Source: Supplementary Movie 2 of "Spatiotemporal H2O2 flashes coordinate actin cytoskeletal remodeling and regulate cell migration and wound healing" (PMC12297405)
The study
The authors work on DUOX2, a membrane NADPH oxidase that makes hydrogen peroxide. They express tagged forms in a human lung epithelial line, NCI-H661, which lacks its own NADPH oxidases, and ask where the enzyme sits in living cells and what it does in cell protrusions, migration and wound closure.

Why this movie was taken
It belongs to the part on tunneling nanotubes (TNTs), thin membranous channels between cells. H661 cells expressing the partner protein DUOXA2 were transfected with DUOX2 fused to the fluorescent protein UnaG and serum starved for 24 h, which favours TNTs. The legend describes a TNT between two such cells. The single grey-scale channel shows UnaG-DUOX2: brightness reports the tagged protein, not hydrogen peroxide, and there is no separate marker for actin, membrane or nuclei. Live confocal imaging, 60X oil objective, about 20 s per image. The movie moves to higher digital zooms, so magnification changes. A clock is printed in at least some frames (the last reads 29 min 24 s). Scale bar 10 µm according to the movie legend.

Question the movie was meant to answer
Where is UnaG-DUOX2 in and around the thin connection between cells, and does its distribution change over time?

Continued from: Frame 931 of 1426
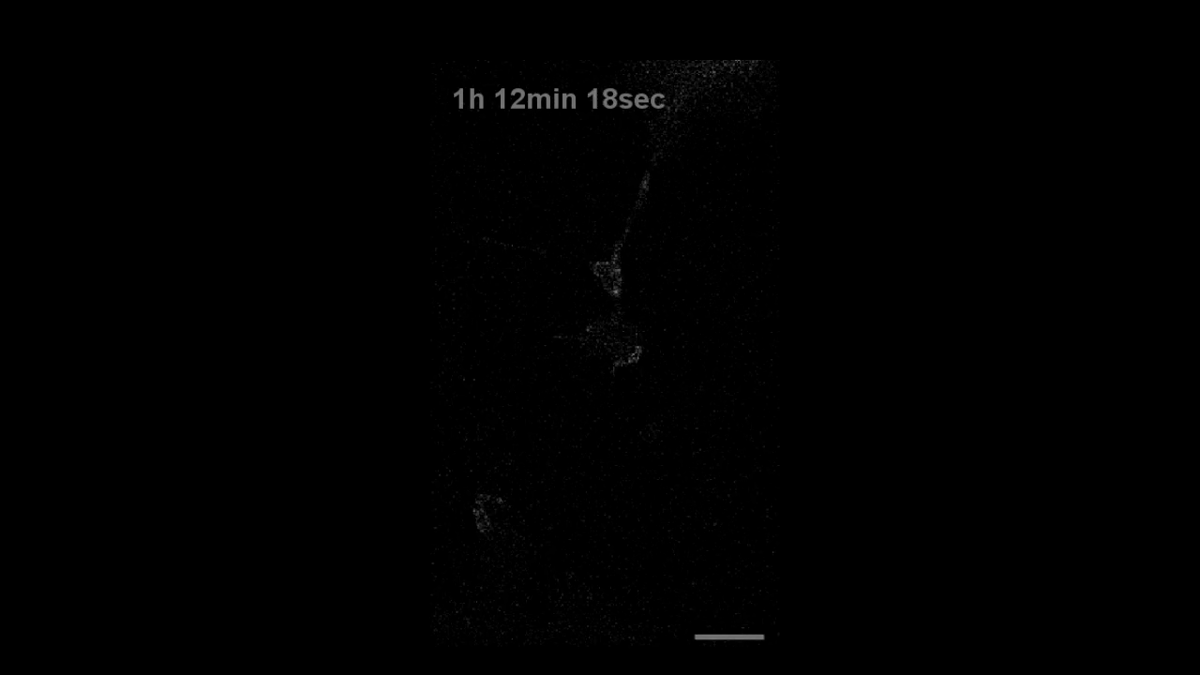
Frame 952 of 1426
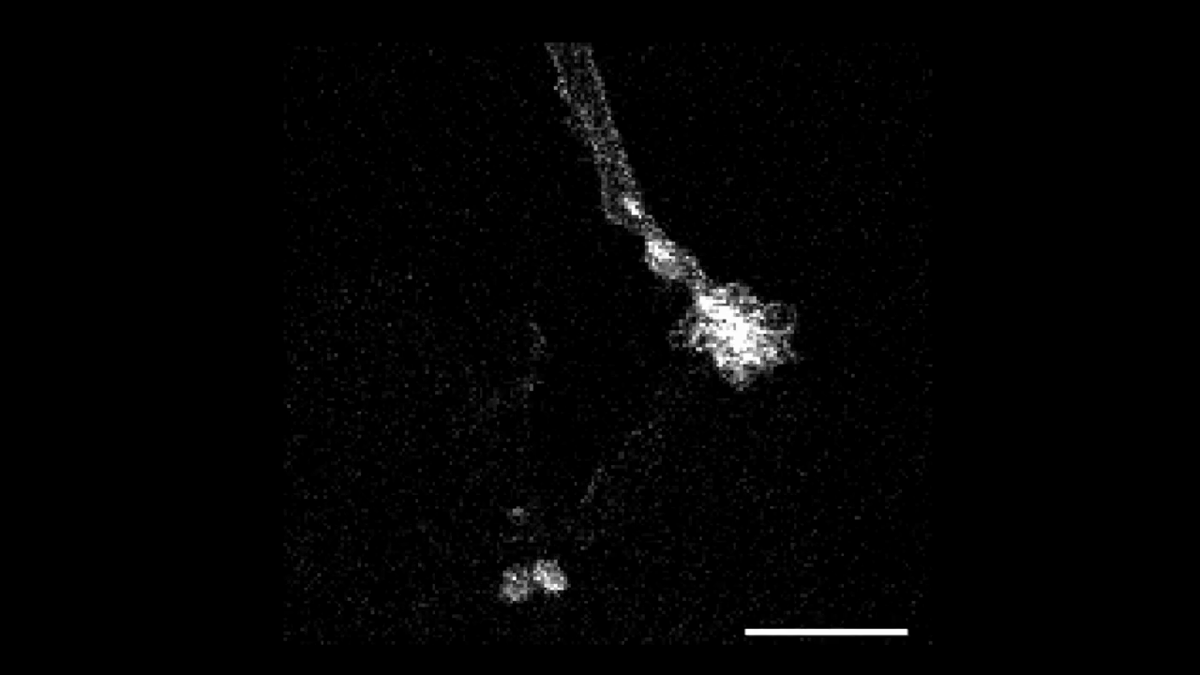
The movie returns to the start of the same event at still higher magnification: this is the tip of the upper cell's process at 0 min, about five times larger than in the overview. UnaG-DUOX2 runs along both margins of a shaft about 2-3 µm wide with a dimmer, grainy interior, which fits enzyme mainly in the plasma membrane around a cytoplasmic core. The shaft narrows to roughly 1 µm on either side of a DUOX2-rich bulge, perhaps cargo or pooled membrane, then opens into a tuft about 7 µm wide.

The tuft's frayed edge and small rimmed loops suggest an actin-driven, ruffling tip. Its brightness may partly reflect folded membrane stacked in the focal plane rather than enzyme enrichment.

Beyond the tip, a faint thread leads most of the way toward two DUOX2-positive bodies, each about 2 µm across, roughly 15 µm away. The field around the bodies carries a weak, even signal that ends near the tuft, the lower cell's lamella, so tip and bodies both sit at its edge or on it. The thread could be a thin nanotube, a retraction fibre or a fold at the lamella's edge. Continuity of cytoplasm is unproven.

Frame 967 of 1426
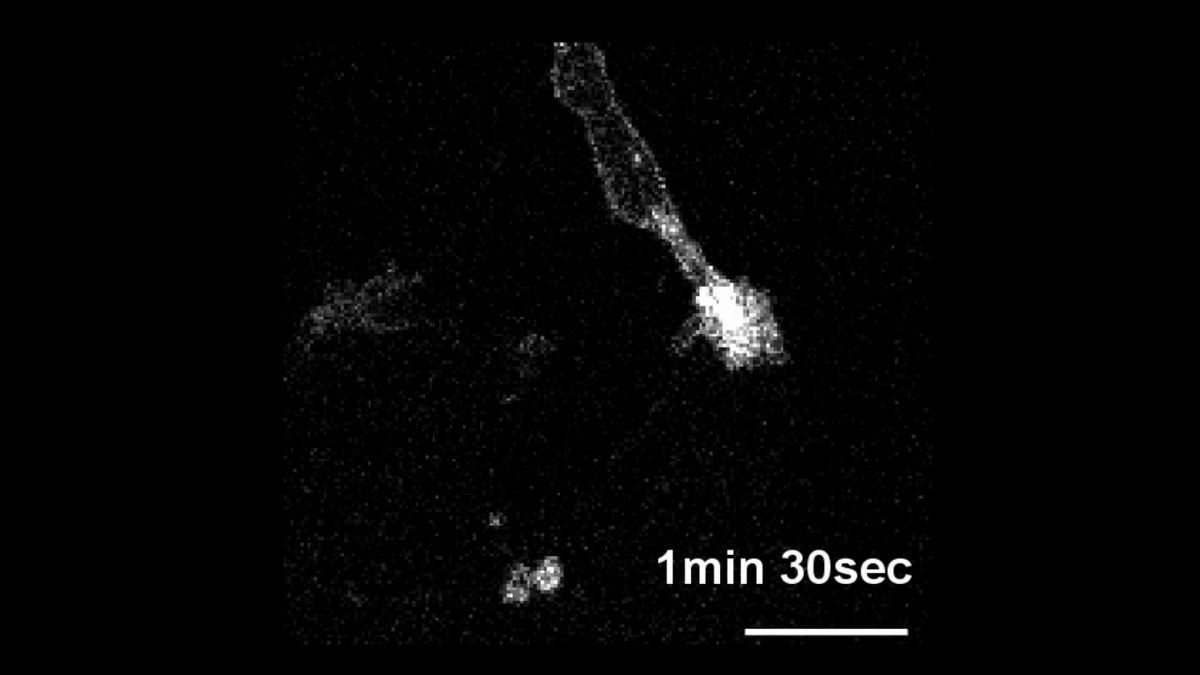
Cytoplasm and membrane are shifting along the process while its tip goes on probing without advancing. Over 90 s, the shaft above the neck swells to about 3.5 µm wide, probably as cytoplasm flows in and is held up at the narrowing. UnaG-DUOX2 stays in a thin line around the dimmer interior, which strengthens the case for plasma membrane. The separate bulge flattens into the neck by about 36 s, so it was more likely pooled membrane and cytoplasm than a fixed cargo.

The tip tuft loses its outer loops and gathers into a denser knob, while a small side spike persists, consistent with ruffles folding back. The faint thread still leaves the same side toward the nearly stationary bodies, with stretches that fade in and out, probably moving through focus. It follows the edge of a notch in the lower cell's lamella, so it may be a lamella edge rather than a tube.

Farther along the same margin, a DUOX2-positive line appears by 54 s and broadens into a frilly patch by 1 min 30 s, as expected of a ruffle on the lower cell. Two cells' fronts are therefore active beside each other, still apart.

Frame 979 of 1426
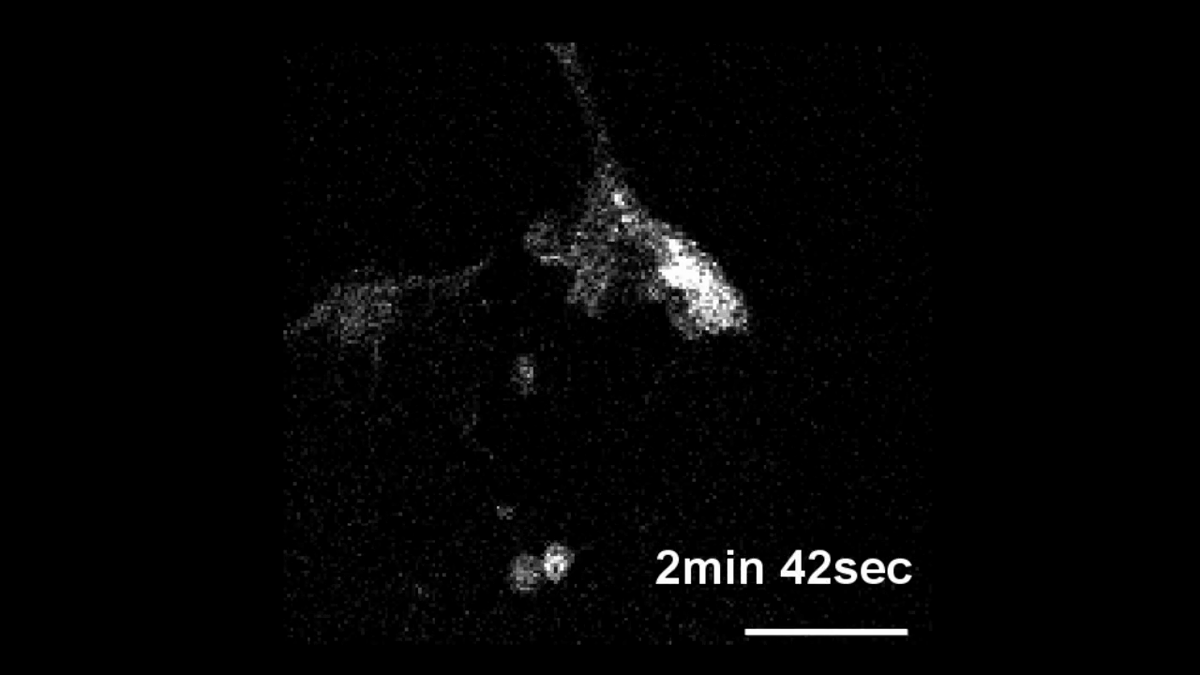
The process drains its swollen shaft and builds a second exploratory front from the side. The shaft, about 3.5 µm wide, thins to a strand of roughly 1 µm by 2 min 24 s. Over the same time a small frill at the lower end of the swelling spreads into a lobed fan extending 7-8 µm from the shaft. Membrane and cytoplasm from the swelling have probably moved into this fan, so the narrowing I described did not simply hold them up. Local actin assembly probably drives the spreading, though the strand's dimming may be partly defocus.

UnaG-DUOX2 enters the new fan but remains brightest in the old tip, which draws back about 3 µm and lengthens along the shaft, probably with folded membrane.

The neighbouring DUOX2-positive patch sends a thin strand toward the new fan, closing to about 2-3 µm by 2 min 42 s without visible contact. This strengthens the case for a second motile protrusion. One of the distant paired bodies now shows a dim centre within a DUOX2-rich rim, suggesting a membrane-bounded body.

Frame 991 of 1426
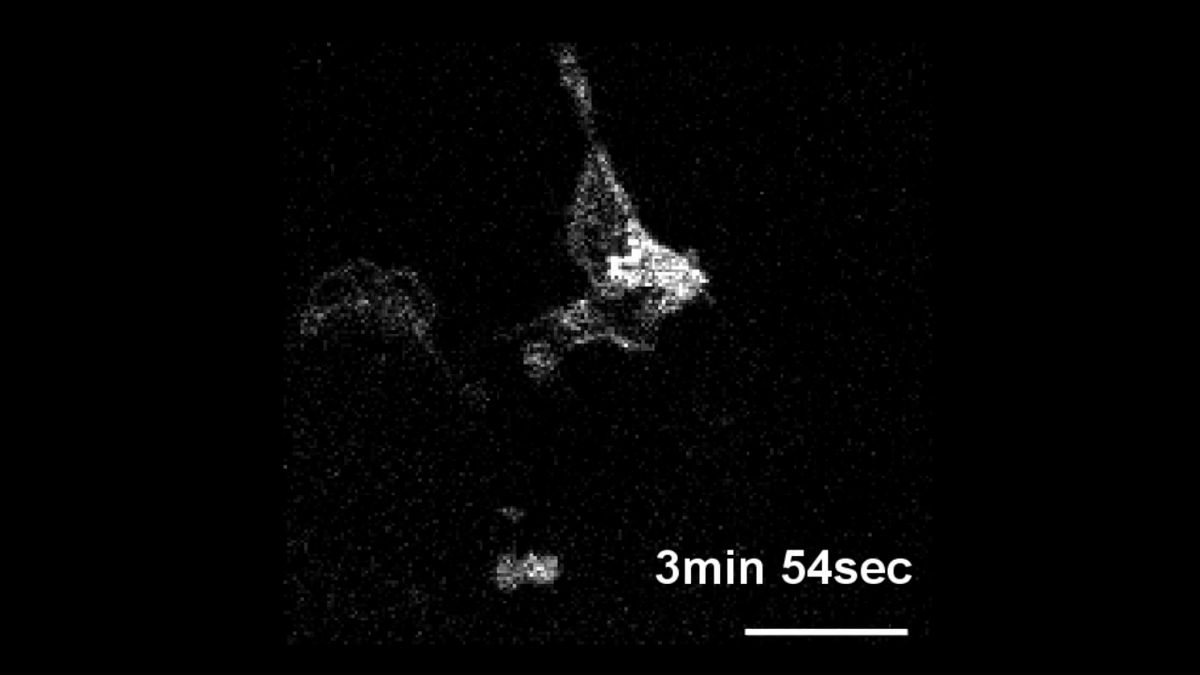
The process is swapping its broad side fan for a narrower, directed protrusion while its old tip continues to retract. The fan's lateral lobes fold in by 3 min 18 s, leaving a teardrop-shaped swelling about 4 µm wide, with UnaG-DUOX2 along its margin and a dim interior, probably plasma membrane around incoming cytoplasm. By 3 min 36 s a lobe about 6 µm long reaches the position of a small isolated DUOX2-positive body, and by 3 min 54 s ends there in a rounded knob. The body has probably been contacted or captured, though fusion is not resolved and overlap is possible.

A concave, DUOX2-lined edge now spans the lobe and old tip, as expected of membrane under tension between two holds. The old tip stays brightest while compacting and drawing back 3-4 µm.

The neighbouring strand has withdrawn and its patch reshapes into an arched margin, supporting a ruffling edge; their near approach produced no bridge. The distant paired bodies swing by about 1 µm, so they are probably only loosely anchored.

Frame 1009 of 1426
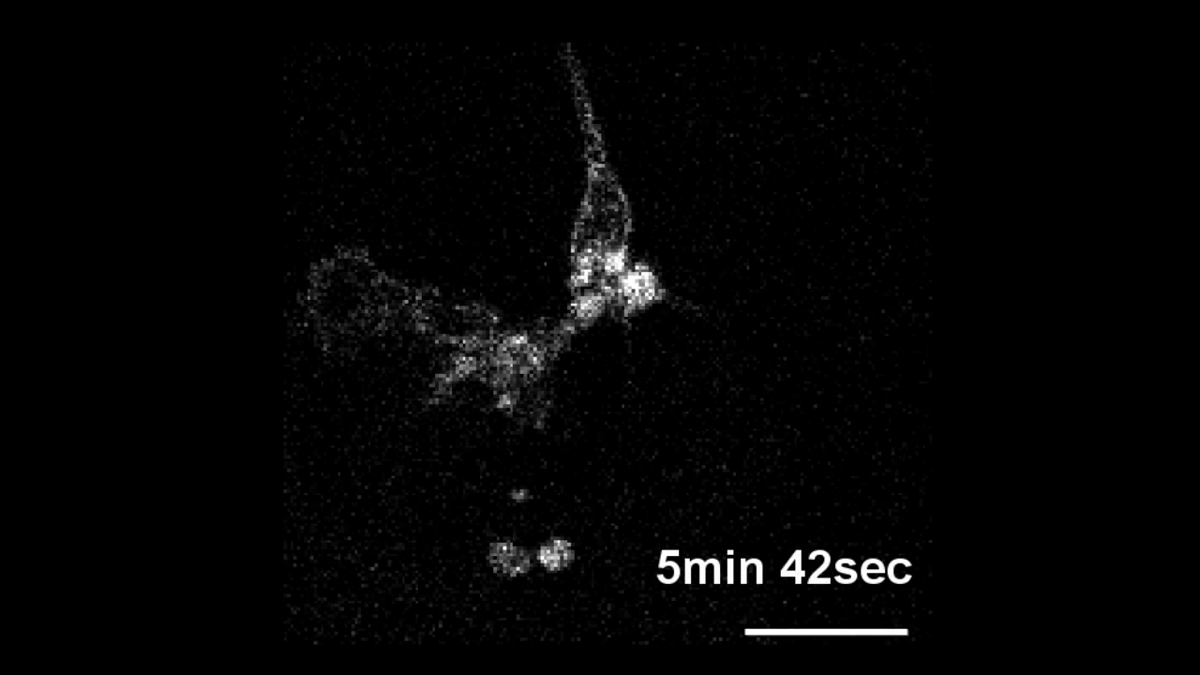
The process now meets the ruffling margin of the lower cell's lamella, and this zoom shows that both fronts take part. Its directed lobe narrows to a stalk about 1 µm wide and, by 4 min 30 s, broadens into a small fan that takes in the terminal knob. The neighbour's arched margin meanwhile sends out an arm, a faint strand appears to bridge the gap by 4 min 48 s, and from 5 min 24 s the two UnaG-DUOX2 signals run together. Actin-driven ruffling on both sides is the likely cause. So the earlier near approach was the prelude to a meeting rather than a failure, but with one label, adhesion or overlap looks the same as membrane fusion, and an open channel is unproven.

The concave edge disappears by 4 min 12 s as the old tip rounds into a compact knob. The saturated DUOX2 patch beside it breaks into several bright spots at the swelling's base, perhaps membrane folds or vesicles; none visibly crosses. The distant bodies separate and round up, so they are distinct.

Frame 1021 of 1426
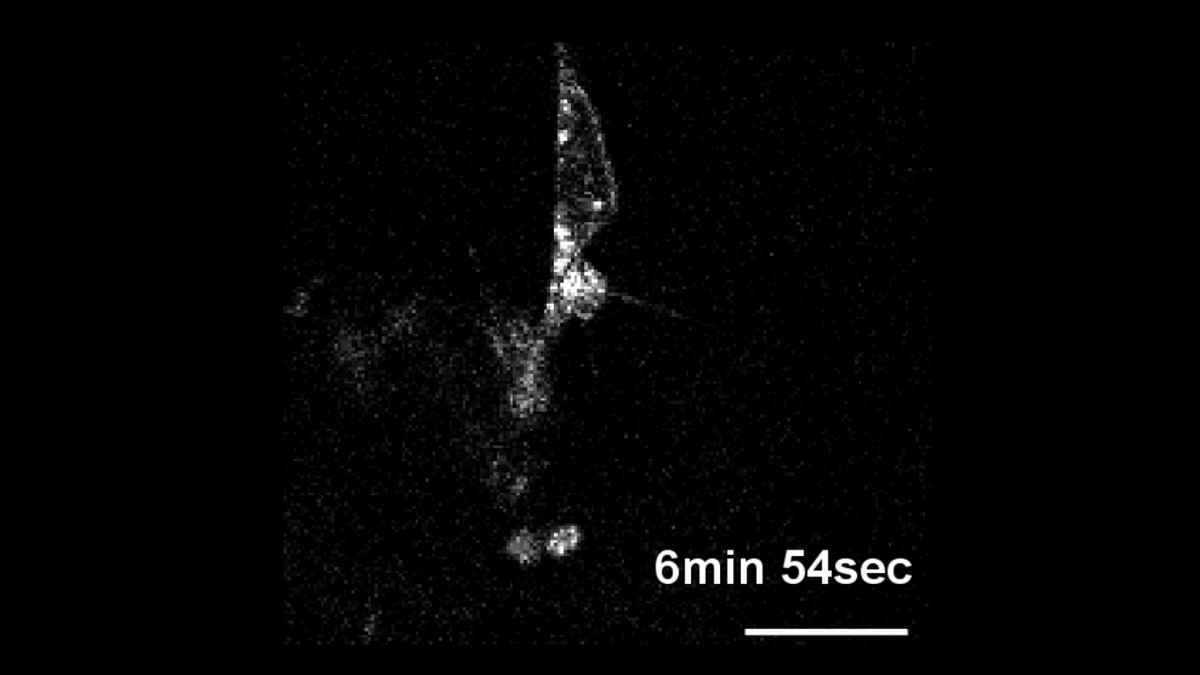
The joined fronts do not stay as they are: the sideways link loosens while the process front turns across the lower cell's lamella toward the paired bodies. The downward lobe lengthens by about 4-5 µm, overlaps the small isolated body by 6 min 18 s and stops about 2 µm short of the pair, then fades distally. Local actin growth probably steers it, but the merged signals hide which cell supplied it. The neighbour's arm breaks into faint patches after 6 min, so that lateral contact was probably brief adhesion or overlap, although defocus could hide a thin strand. The two cells are not apart, however: the lower cell's faint lamella still lies beside and perhaps beneath the front, and the paired bodies lie on it.

Meanwhile, the swelling's upper end spreads roughly 5 µm back toward the process's own cell while its base pinches, suggesting rearward cytoplasmic flow. Bright DUOX2 spots appear along one margin, perhaps vesicles or folds. The old tip merges into the base, trailing a thin retraction fibre, and shaft, base and stalk become nearly straight, consistent with tension. UnaG-DUOX2 thus follows the remodelled membrane, with no proven transfer.

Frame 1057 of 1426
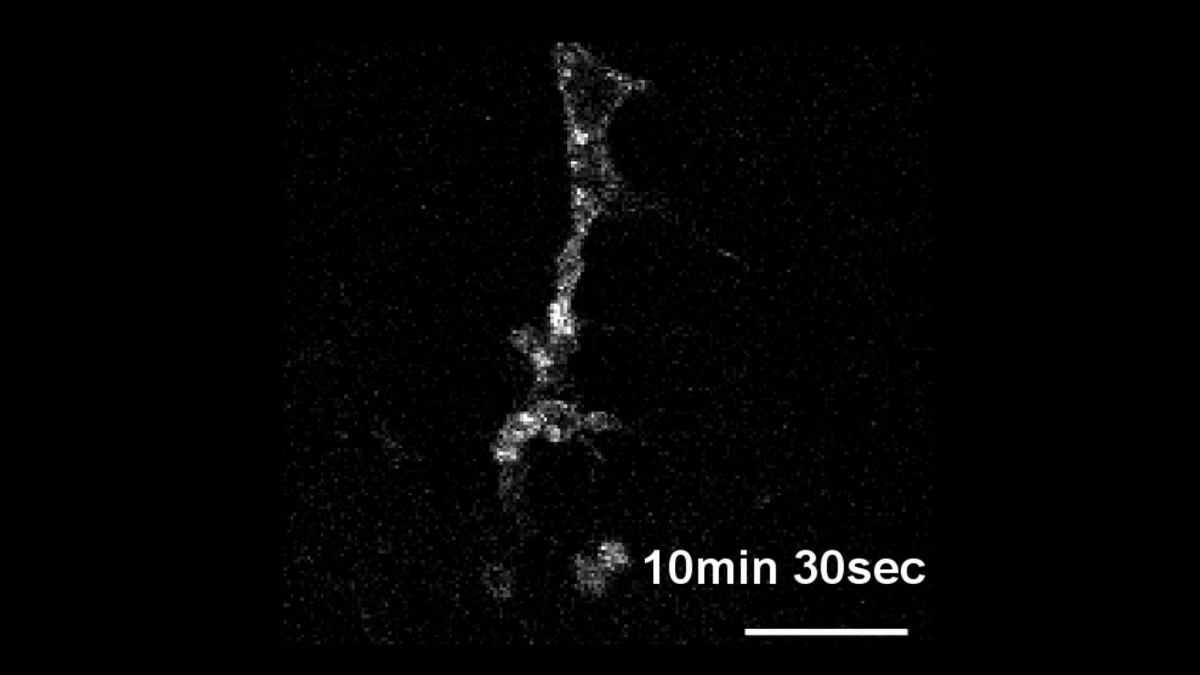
The process rebuilds its front into a fork. The bright patches on the lower cell's margin fade by about 9 min while the lobe stays continuous with the shaft, so most of the lobe probably belongs to this process; the lower cell's faint lamella still lies alongside it. Side arms sprout from the lobe's end at about 8 min, spread by 9 min 54 s into a fan about 7 µm wide with a thin, filopodium-like spike, then fold by 10 min 30 s into a hooked, DUOX2-rich arch, as expected of actin-driven ruffling.

The pinched base lengthens into a stalk about 1 µm wide, and the old tip is absorbed in line as a bright node. The upper swelling grows its own side arm, with UnaG-DUOX2 outlining a dim interior.

The front's faint distal end comes within 1-2 µm of the paired bodies at 7 min 30 s to 8 min 6 s and thins to a strand by 8 min 42 s, then breaks up. The pair drifts about 4 µm away, suggesting weak anchorage and no durable hold. A rimmed body appears nearby, perhaps shed membrane or another protrusion entering focus.

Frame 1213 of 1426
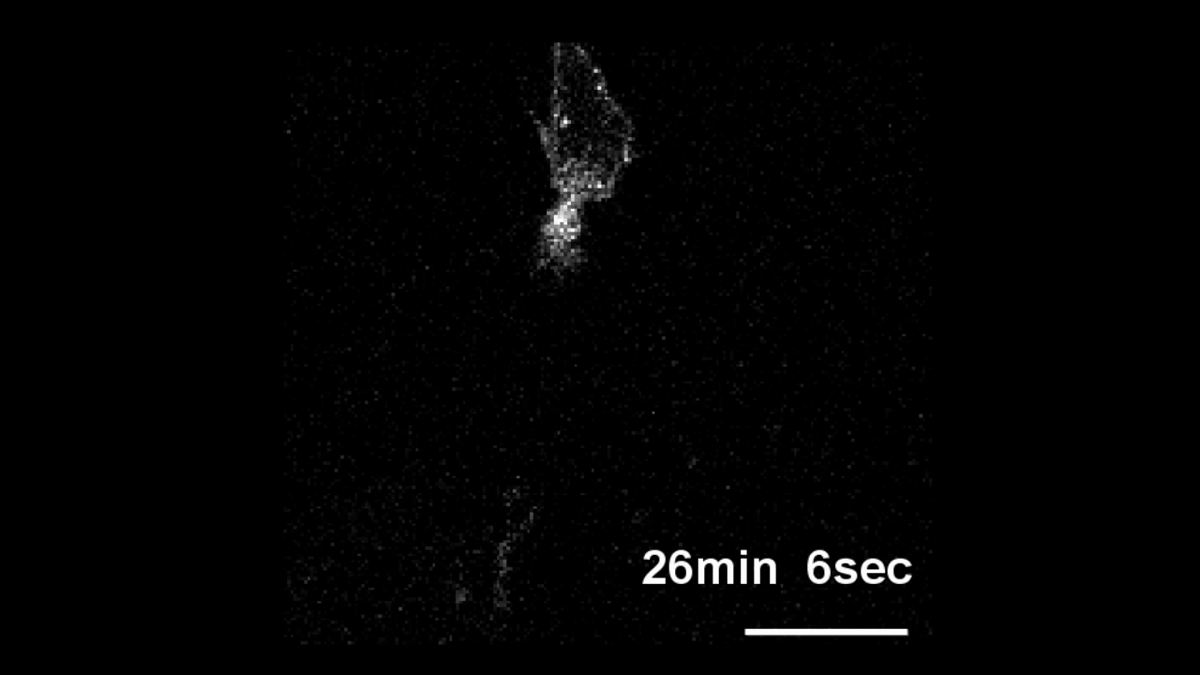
The process reaches the paired bodies once more, loses its hold and recovers its membrane, so this attempt also ends without a lasting bridge. The forked front draws out a narrow spike at about 13 min and folds by 14 min 42 s into a swelling with a UnaG-DUOX2 rim. A small bead forms on its tip at 15 min 36 s to 15 min 54 s. From then until about 18 min faint, forked strands run from the tip, one to the paired bodies, and the bead is no longer separate. The strands could be fine processes or retraction fibres, or the edge of the lower cell's lamella, so neither fusion nor transfer of the bead is shown.

The hold fails soon after 18 min 36 s. The tip draws back about 5 µm in little more than a minute and about 10 µm by 23 min 24 s, then more slowly, probably as actomyosin tension pulls it in; faint side strands at 23 min 24 s resemble retraction fibres. The stalk and its knobs merge as the process shortens, and the shaft swells into a chamber 5-7 µm wide with a dim interior, suggesting returned cytoplasm inside DUOX2-bearing plasma membrane. The brightest signal stays in the blunt tip, probably folded membrane.

The bodies swing back into line with the process, then move steadily toward the lower cell and leave the field by about 23 min, as the lamella below the tip also recedes. A faint strand about 7 µm long at 26 min is probably part of that cell's margin.

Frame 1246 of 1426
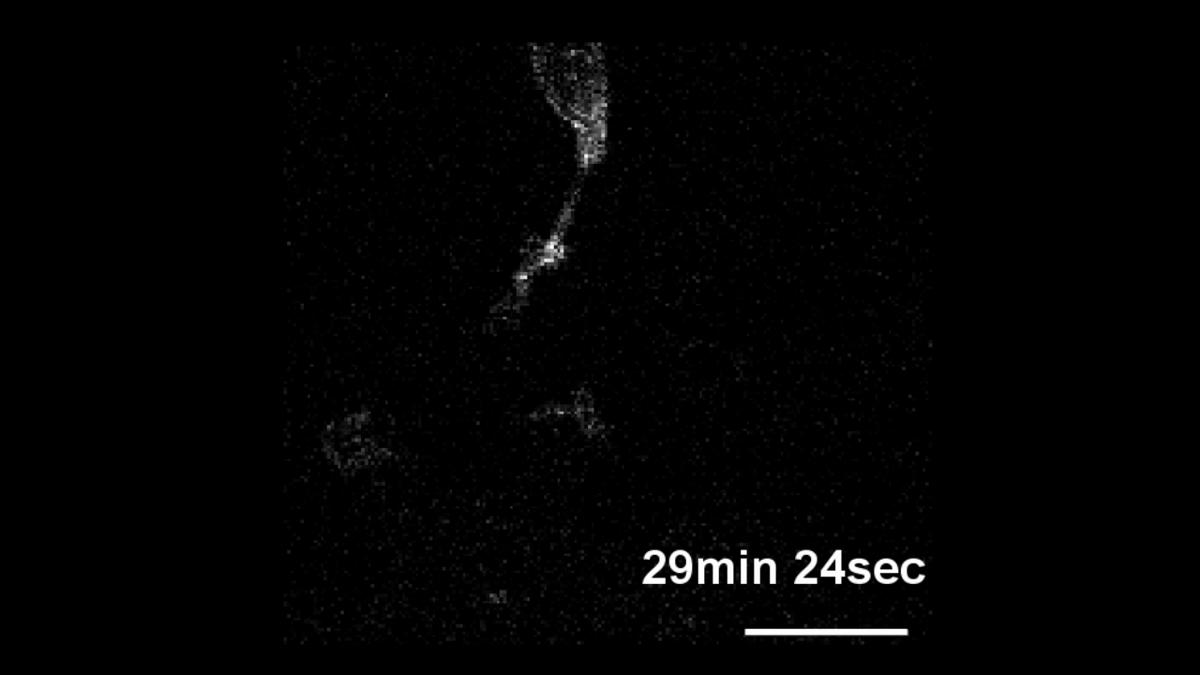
The process goes back to probing, so the withdrawal was another phase of its retract-and-extend cycle. From 26 min 6 s to 29 min 24 s the blunt tip draws out into a process, and its reach beyond the chamber grows from about 5 to 12 µm. The tip first forms a tube, then by 29 min 24 s a thread about 1 µm wide or less, with a knob and a frayed end. The chamber's edge also recedes about 2 µm, so both tip advance, probably actin-driven, and tension from the cell seem to stretch it. UnaG-DUOX2 spreads along the process from its compact tip, consistent with folded membrane being paid out.

The distant strand shortens and fades by 27 min 18 s. By 28 min 48 s two DUOX2-positive arcs appear nearer the tip, then reshape into a lacy patch and a bent strand. They lie on the lower cell's side, where its faint lamella is again detectable, and are probably ruffles on its margin. That cell is therefore also advancing, but a gap of about 6 µm remains, so no bridge is shown.

